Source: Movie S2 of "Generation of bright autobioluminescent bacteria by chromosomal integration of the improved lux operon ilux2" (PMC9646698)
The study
The author mutates the genes of the bacterial bioluminescence (lux) system and inserts the resulting operon, ilux2, into the chromosome of Escherichia coli, so that the cells make light without added substrate. The strain is then tested for imaging bacteria in different samples.

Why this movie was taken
It is one of five long-term recordings on different foods. A slice of raw potato in a covered 6 cm dish was inoculated with E. coli Top10 carrying chromosomal ilux2 (about 1 million colony-forming units per the movie legend; the methods say about 5 million). The signal is bioluminescence, which only living, metabolically active cells emit; the potato itself is not shown. Colours are a display scale for intensity, set to the minimum and maximum of the whole series. Single panel, room temperature, 1 min exposure, one image per hour; printed clock 00:00 to 49:00 hours. Scale bar 1 cm.

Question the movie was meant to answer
How do the strength and spatial distribution of the bacterial light on raw potato behave over about two days?

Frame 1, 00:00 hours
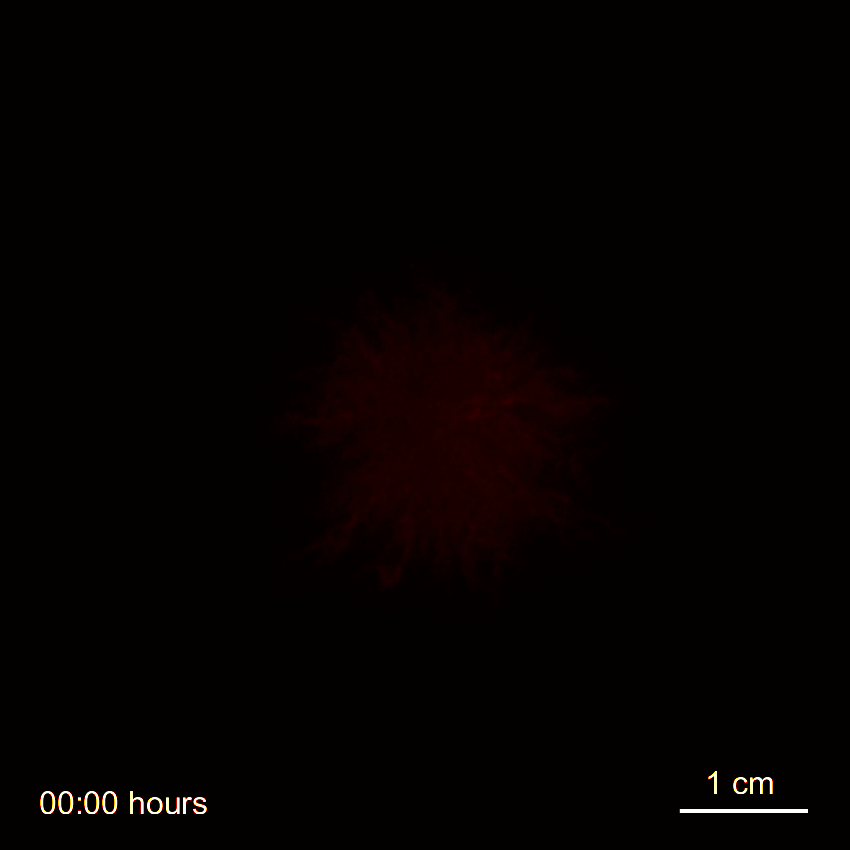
The living reporter here is E. coli on the cut face of a raw potato. Each cell carries ilux2 in its chromosome and makes both luciferase and the enzymes that regenerate its fatty aldehyde substrate. Luciferase oxidises reduced flavin and aldehyde with oxygen, so light draws on the cell's reducing power, ATP and NADPH, and reports cell number multiplied by metabolic activity per cell. The potato is unlabelled. Its cut cells should leak sugars, amino acids and minerals; E. coli cannot digest the starch, and Top10 needs an outside source of leucine, so growth would depend on this sap. Wounded tuber also makes phenolics and consumes oxygen, which could hold the bacteria back.

At time zero the inoculum is already alive and glowing, but weakly relative to the maximum of the series. It covers a patch about 2.5 cm across, fairly even inside, with a feathery fringe and a slightly brighter streak off centre. Bacteria have had no time to grow that far, so the fringe probably records liquid drawn outward by capillarity along the cut surface, and the streak a groove holding more cells. The coming two days will test whether this population multiplies, spreads or exhausts its resources.

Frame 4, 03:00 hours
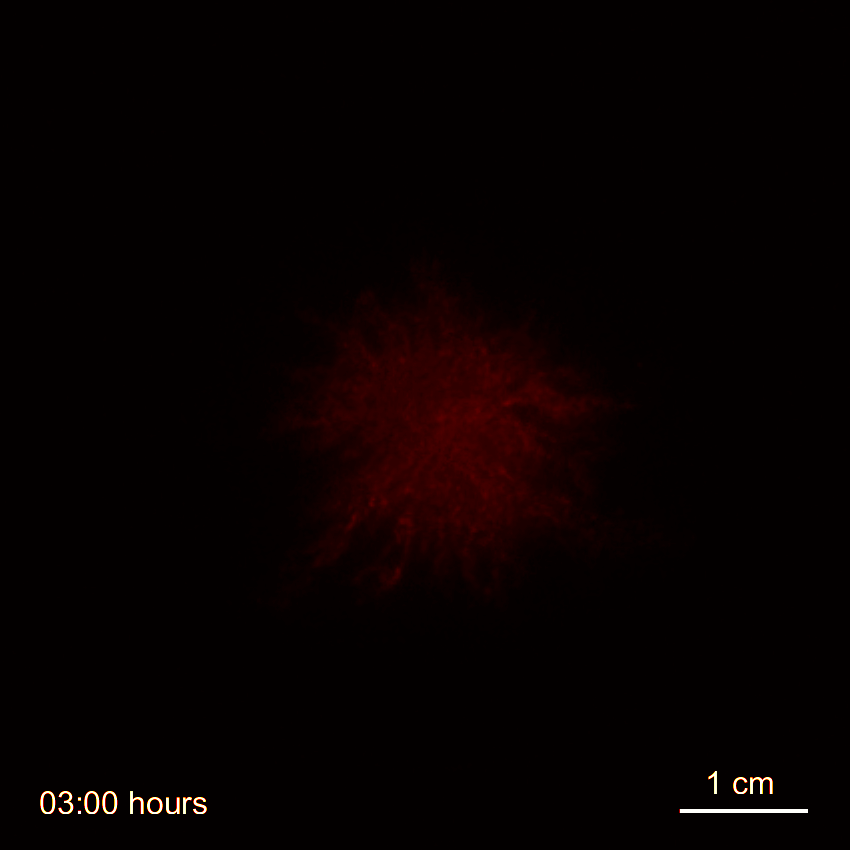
The bacteria are becoming more luminous on the potato without an obvious pause: the light climbs at each hourly image, across the whole inoculated patch, and has about doubled since the start. The sap is evidently supporting their metabolism, and wound phenolics or oxygen shortage are not yet holding the light down. At room temperature E. coli usually needs an hour or more per division, so three hours allows perhaps one or two doublings. Growth may therefore explain part of the gain, with the rest coming from cells recovering after transfer and making more luciferase, reduced flavin and aldehyde. Light alone cannot separate the two.

The radiating strands and bright points were already faintly present at time zero and now simply stand clear of the dark. These fixed points are probably pockets of the cut surface where bacteria are concentrated or better fed. Centre and fringe brighten by nearly the same factor, so the population keeps its original footprint. The tips seem to reach a few millimetres farther only because sparse cells already there now exceed detection; an outline drawn at a fixed fraction of the rising light does not move.

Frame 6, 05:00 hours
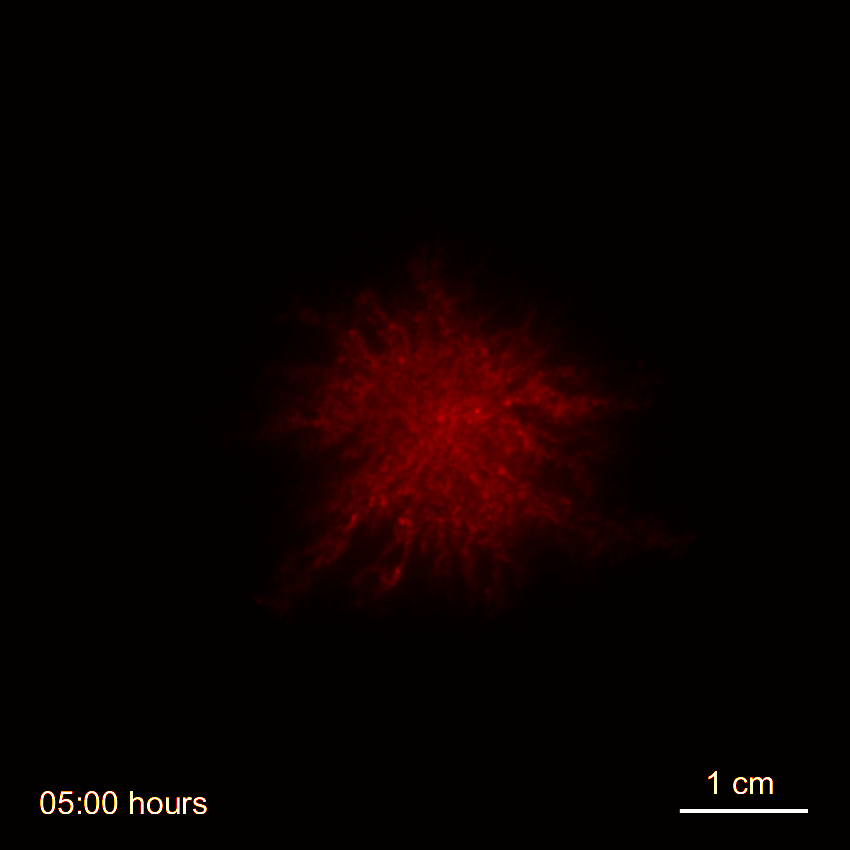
The bacteria are now probably multiplying in earnest. Their light rises strongly across the whole patch, by about a third between 03:00 and 04:00 and by nearly half between 04:00 and 05:00. A brief recovery from transfer should taper off, whereas dividing cells add more light each hour, so the rise favours growth. The steepening of the proportional rate itself also suggests more luciferase or flavin and aldehyde supply per cell.

The population is building up in place. The same bright points and radial strands persist and intensify, and the dark gaps between the fringe fingers stay largely empty, so cells are not visibly migrating across the surface. The centre remains brightest, but it grows by about the same factor as the fringe, roughly twofold in two hours. Its lead is therefore probably inherited from a denser inoculum, and oxygen is evidently not yet limiting luciferase there, despite both bacterial and tuber respiration. More of the longest fingers become detectable, as sparse outlying cells grow into view; relative to the brightening patch they do not lengthen.

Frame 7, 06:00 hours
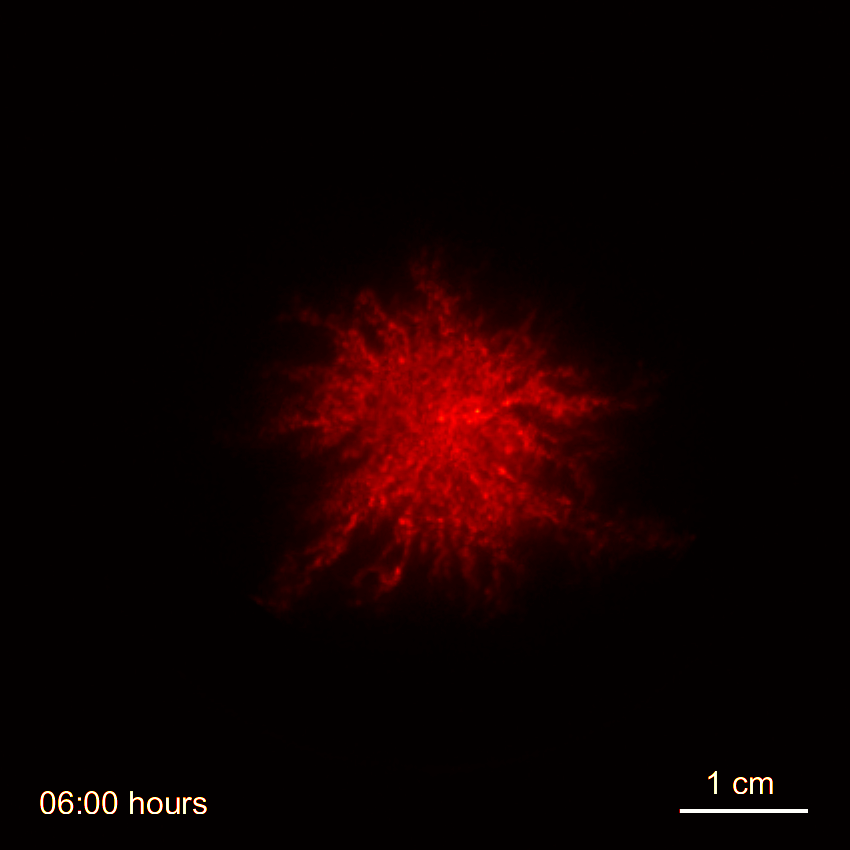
The bacterial population is still accelerating: its light rises by about two thirds in this hour, against nearly half in the one before. A compounding rise fits cell division, but this pace would double the light in about 1.4 hours and the proportional rate is still climbing. Steady division alone would give a constant rate, so each cell is probably also making more light, through accumulating luciferase or better flavin and aldehyde supply.

Centre, strands and fringe all brighten together, the fringe by slightly the larger factor, so the leaked sap appears to feed cells across the patch, and the central lead still looks inherited from a denser inoculum. The brightest pockets stay where they were and intensify, as expected of microcolonies growing in place. The longest fingers gain light but hardly any length, which again argues against continued wicking or swimming. Nothing yet suggests that oxygen, leucine or wound phenolics are limiting light output.

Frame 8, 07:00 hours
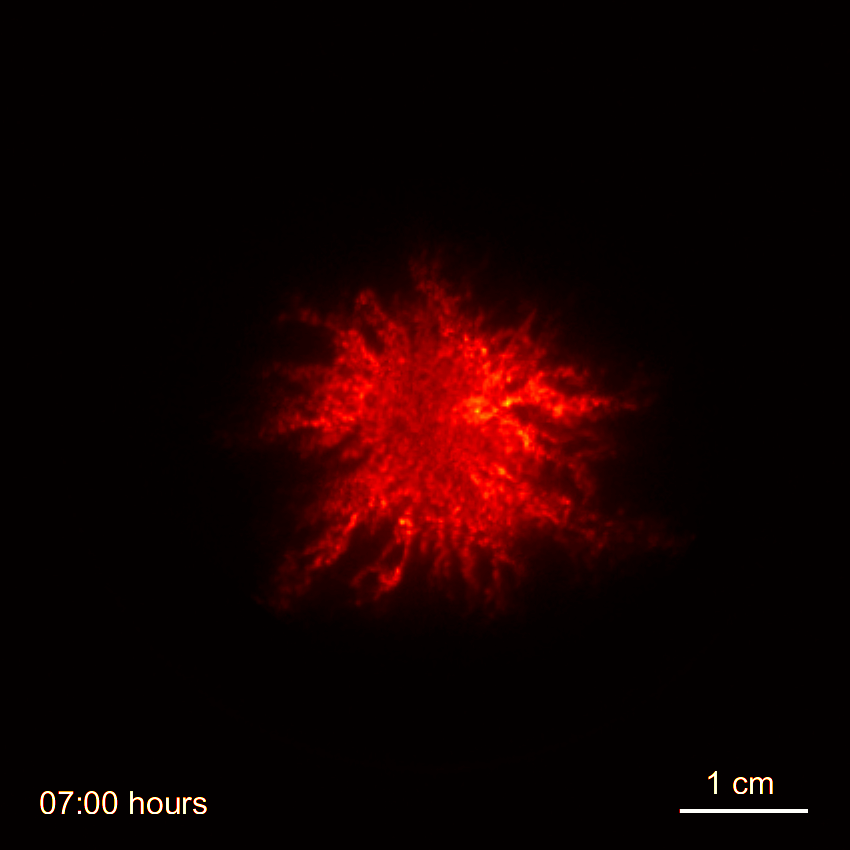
The bacterial population is no longer behaving as one: cells around the middle of the patch and along the fingers keep gaining light strongly, by about half, while the central zone barely gains and now looks slightly dimmer than its surroundings. The centre's earlier lead is gone except in the bright pockets on one flank, which still intensify.

A stall where cells were probably most crowded suggests local limitation. Oxygen is a strong candidate, because luciferase consumes it and dense bacteria plus respiring tuber beneath a liquid film could draw it down within an hour. Exhausted sugar or leucine, or acid from fermentation, could do the same. The central cells need not be dying; they may still divide while emitting less per cell.

The sparse cells of the fringe and most finger tips keep almost the same proportional gain as an hour ago, about 1.6-fold, without lengthening. Their continued rise shows that the sap and the exposed surface still support light production where bacteria are few, which strengthens crowding as the reason for the central stall. Bright pockets keep their positions, so redistribution of cells is an unlikely cause of the new pattern.

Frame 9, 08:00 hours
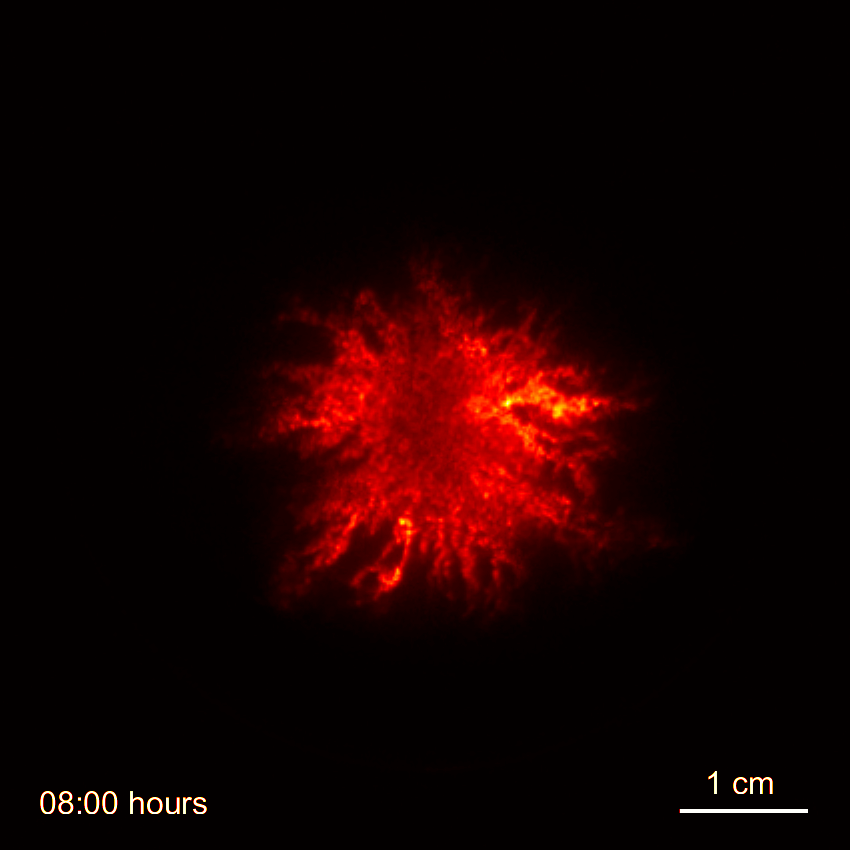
The bacteria in the crowded centre are now losing light, about a fifth in this hour, and the dim zone has widened outward. The innermost bright pocket, still intensifying an hour ago, fades, while cells a few millimetres farther out along the same finger become the brightest on the potato. Two pockets in an isolated strand near the edge also gain.

This order, dense interior first and narrow strands later, fits a shortage that follows local crowding. Cells in a strand border nearly empty potato, so they share oxygen and diffusing sap with fewer neighbours. Oxygen shortage remains my leading guess, since it would dim luciferase quickly without killing cells, but leucine or sugar depletion, or acid, would produce the same map.

Most of the fringe is still brightening, typically by about a fifth, and this just outweighs the central loss: total light rises only a few per cent, to about ten times its starting level. The gain is uneven, strongest around the brightest finger and the strand and absent on one neighbouring flank, so local sap or surface conditions matter too. The strands stay in place, so emission is shifting outward without visible migration.

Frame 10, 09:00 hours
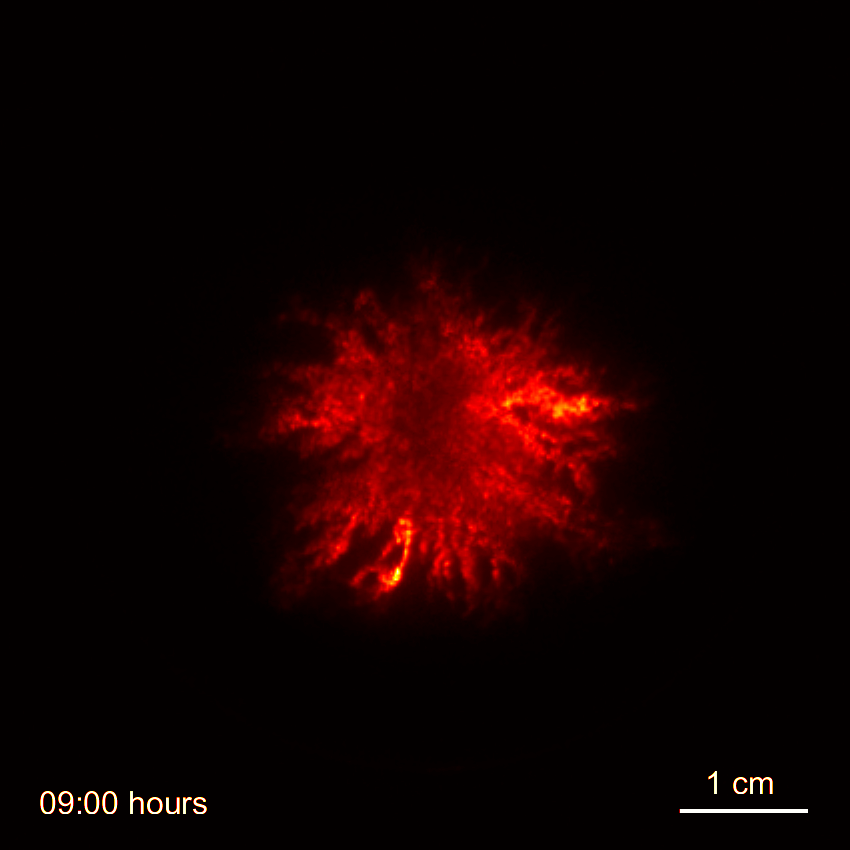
The bacterial population as a whole has passed its first peak: cells across most of the patch now emit less than an hour ago. The decline is deepest in the crowded centre, where the dim zone keeps widening, and it now includes the broad flanks and many finger bases. The cells need not be dying. Falling oxygen, or slower metabolism as sugar or leucine runs short, would cut reduced flavin and aldehyde supply and dim living cells.

The isolated strand near the edge does the opposite. Its cells brighten along the connecting thread and most strongly in the outer pocket, now among the brightest sites on the potato. In the brightest finger, the inner pocket fades while cells farther out hold up. Both fit less competition at the margin, but some comparably narrow fingers nearby only hold steady, so strand width alone is not enough. That strand probably also sits on richer sap or began with fewer cells. Emission again shifts outward without visible migration.

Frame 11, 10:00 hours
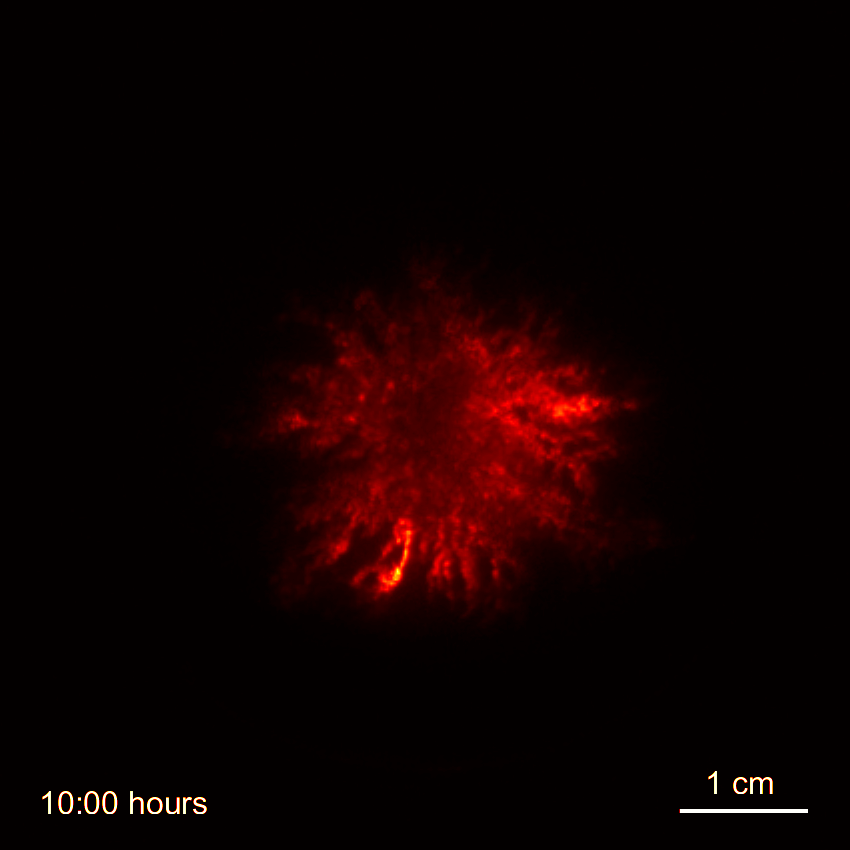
The bacteria are now losing light almost everywhere, including at the margin that resisted an hour ago. The isolated strand has stopped gaining and dims slightly, though its outer pocket remains the brightest site, and the formerly brightest finger fades along its length, most clearly toward its base. The short parallel fingers beside the strand nearly hold their level, so local supply still matters.

The loss is lopsided: cells on the flank opposite the brightest finger, and many in the sparse fringe, dim more than those around that finger. Crowding and oxygen shortage alone would not predict this. Uneven sap, patchy wound phenolics or a drying surface probably add to it, and depletion of sugar or leucine becomes more plausible as a wider limit. A few small pockets on the fading flank now stand out because they keep their light, perhaps as better-fed microcolonies. Emission persists across the patch, so many cells remain metabolically active; the dimming alone cannot show death.

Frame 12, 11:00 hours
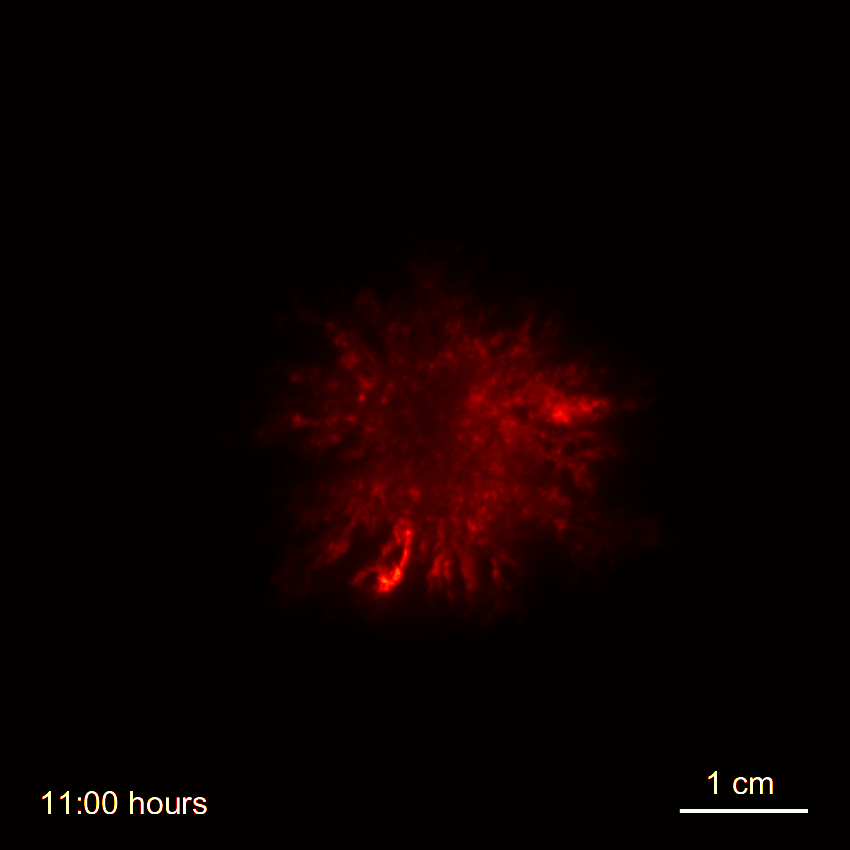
The bacteria are still powering down, and the limit now bites hardest on cells that had been spared longest. The brightest finger loses over a third of its light within the hour, mostly along its base and middle, breaking into separate patches and leaving one strong pocket toward its tip. The already dim centre loses less, about a quarter. The finger cells seem to be following the centre's course a few hours later, as expected if each site draws down its own oxygen, leucine or sugar at a pace set by local crowding and supply.

In the isolated strand, the thread and the inner side of the outer pocket dim, while the pocket's outermost cells hold their light, so its peak shifts about a millimetre outward. That favours supply from the uncolonised border over bacterial movement, since the strand keeps its shape. The short parallel fingers beside it now lose about a quarter as well, so they have joined the general decline. A small pocket near the strand's base holds its light or gains a little, probably as a local difference in metabolism, though one hour is too short to call this recovery.

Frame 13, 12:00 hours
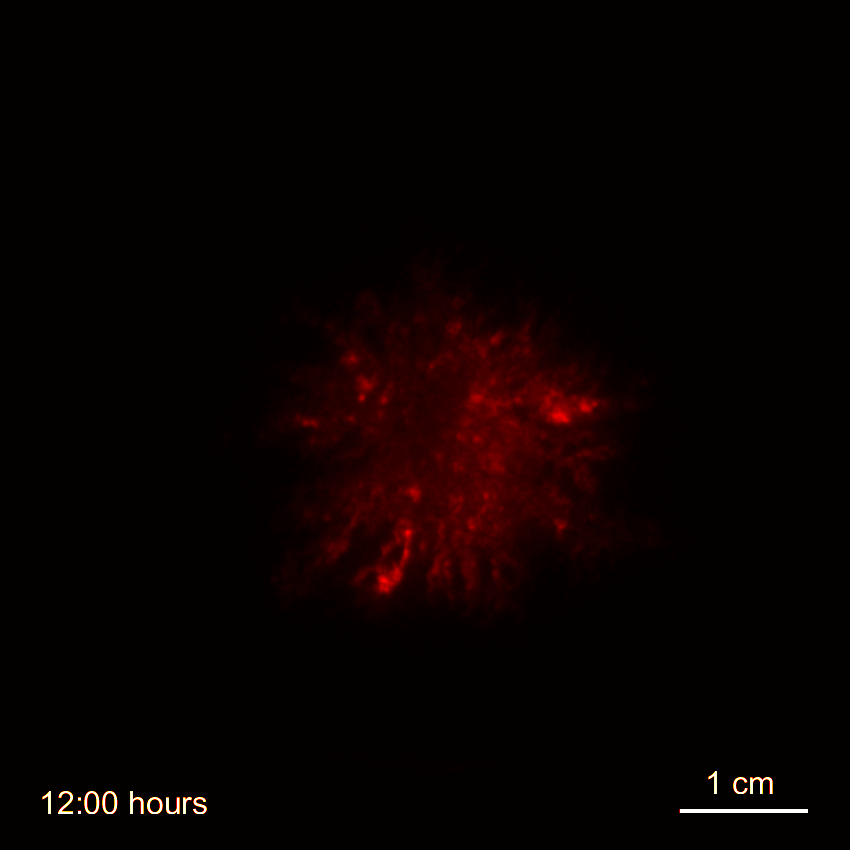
The bacteria keep dimming as a population, by about a quarter in this hour, but a minority of microcolonies are going the other way, so emission is breaking up into discrete foci. The isolated strand takes the heaviest loss, over a third: its thread and outer pocket drop sharply, and the parallel fingers beside it fall further. Supply from the bare border therefore only delayed the limit.

Against this, the pocket near the strand's base edges up for a second hour. A few spots on the opposite flank and upper fringe also hold or brighten slightly while their surroundings darken. A shared shortage of oxygen or leucine should not spare such small sites, so these cells probably have local help: sap from newly leaking tuber cells, better air access, or an earlier switch to a second carbon source such as excreted acetate. The gains are small, about a tenth, so they may not last. The foci sit at or near existing bright sites, which argues against migration.

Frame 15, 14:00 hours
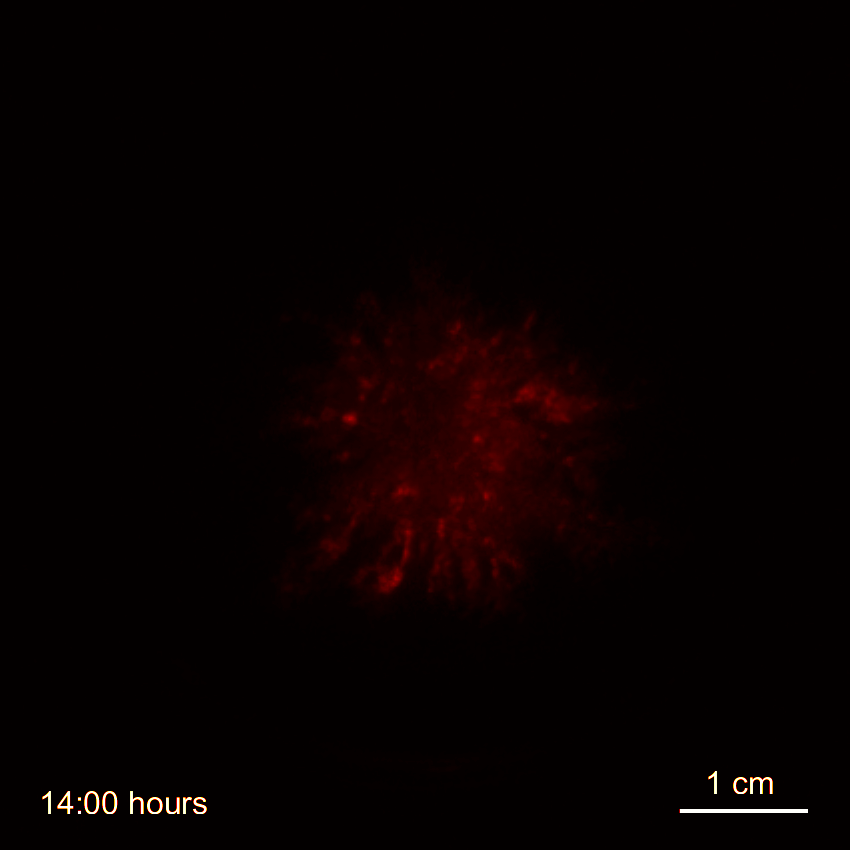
The bacteria are still powering down across the potato, and the two strongest margin sites now lose most of their lead. The outer pocket of the isolated strand drops mainly in the first hour, and the brightest finger as a whole mainly in the second. The finger's outermost cells fade most while its inner part holds up better, so open border no longer gives an advantage; outer sap may be exhausted, or the edge drying.

Single microcolonies now switch up and down within an hour. The pocket near the strand's base fades by 13:00 and barely recovers. The strand's thread brightens by a fifth or more at 13:00, then loses over half its light by 14:00, while a faint spot on the opposite flank gains about 60% in that hour and becomes one of the brightest. The flank spot alone could not rule out growth, since the whole population once rose that fast, but a rise followed by halving in an hour is hard to explain by cells dividing and vanishing. Cells already there are probably changing how much light each makes, perhaps as oxygen or fresh sap briefly reaches them. Such responsiveness suggests that some dim cells are alive but limited.

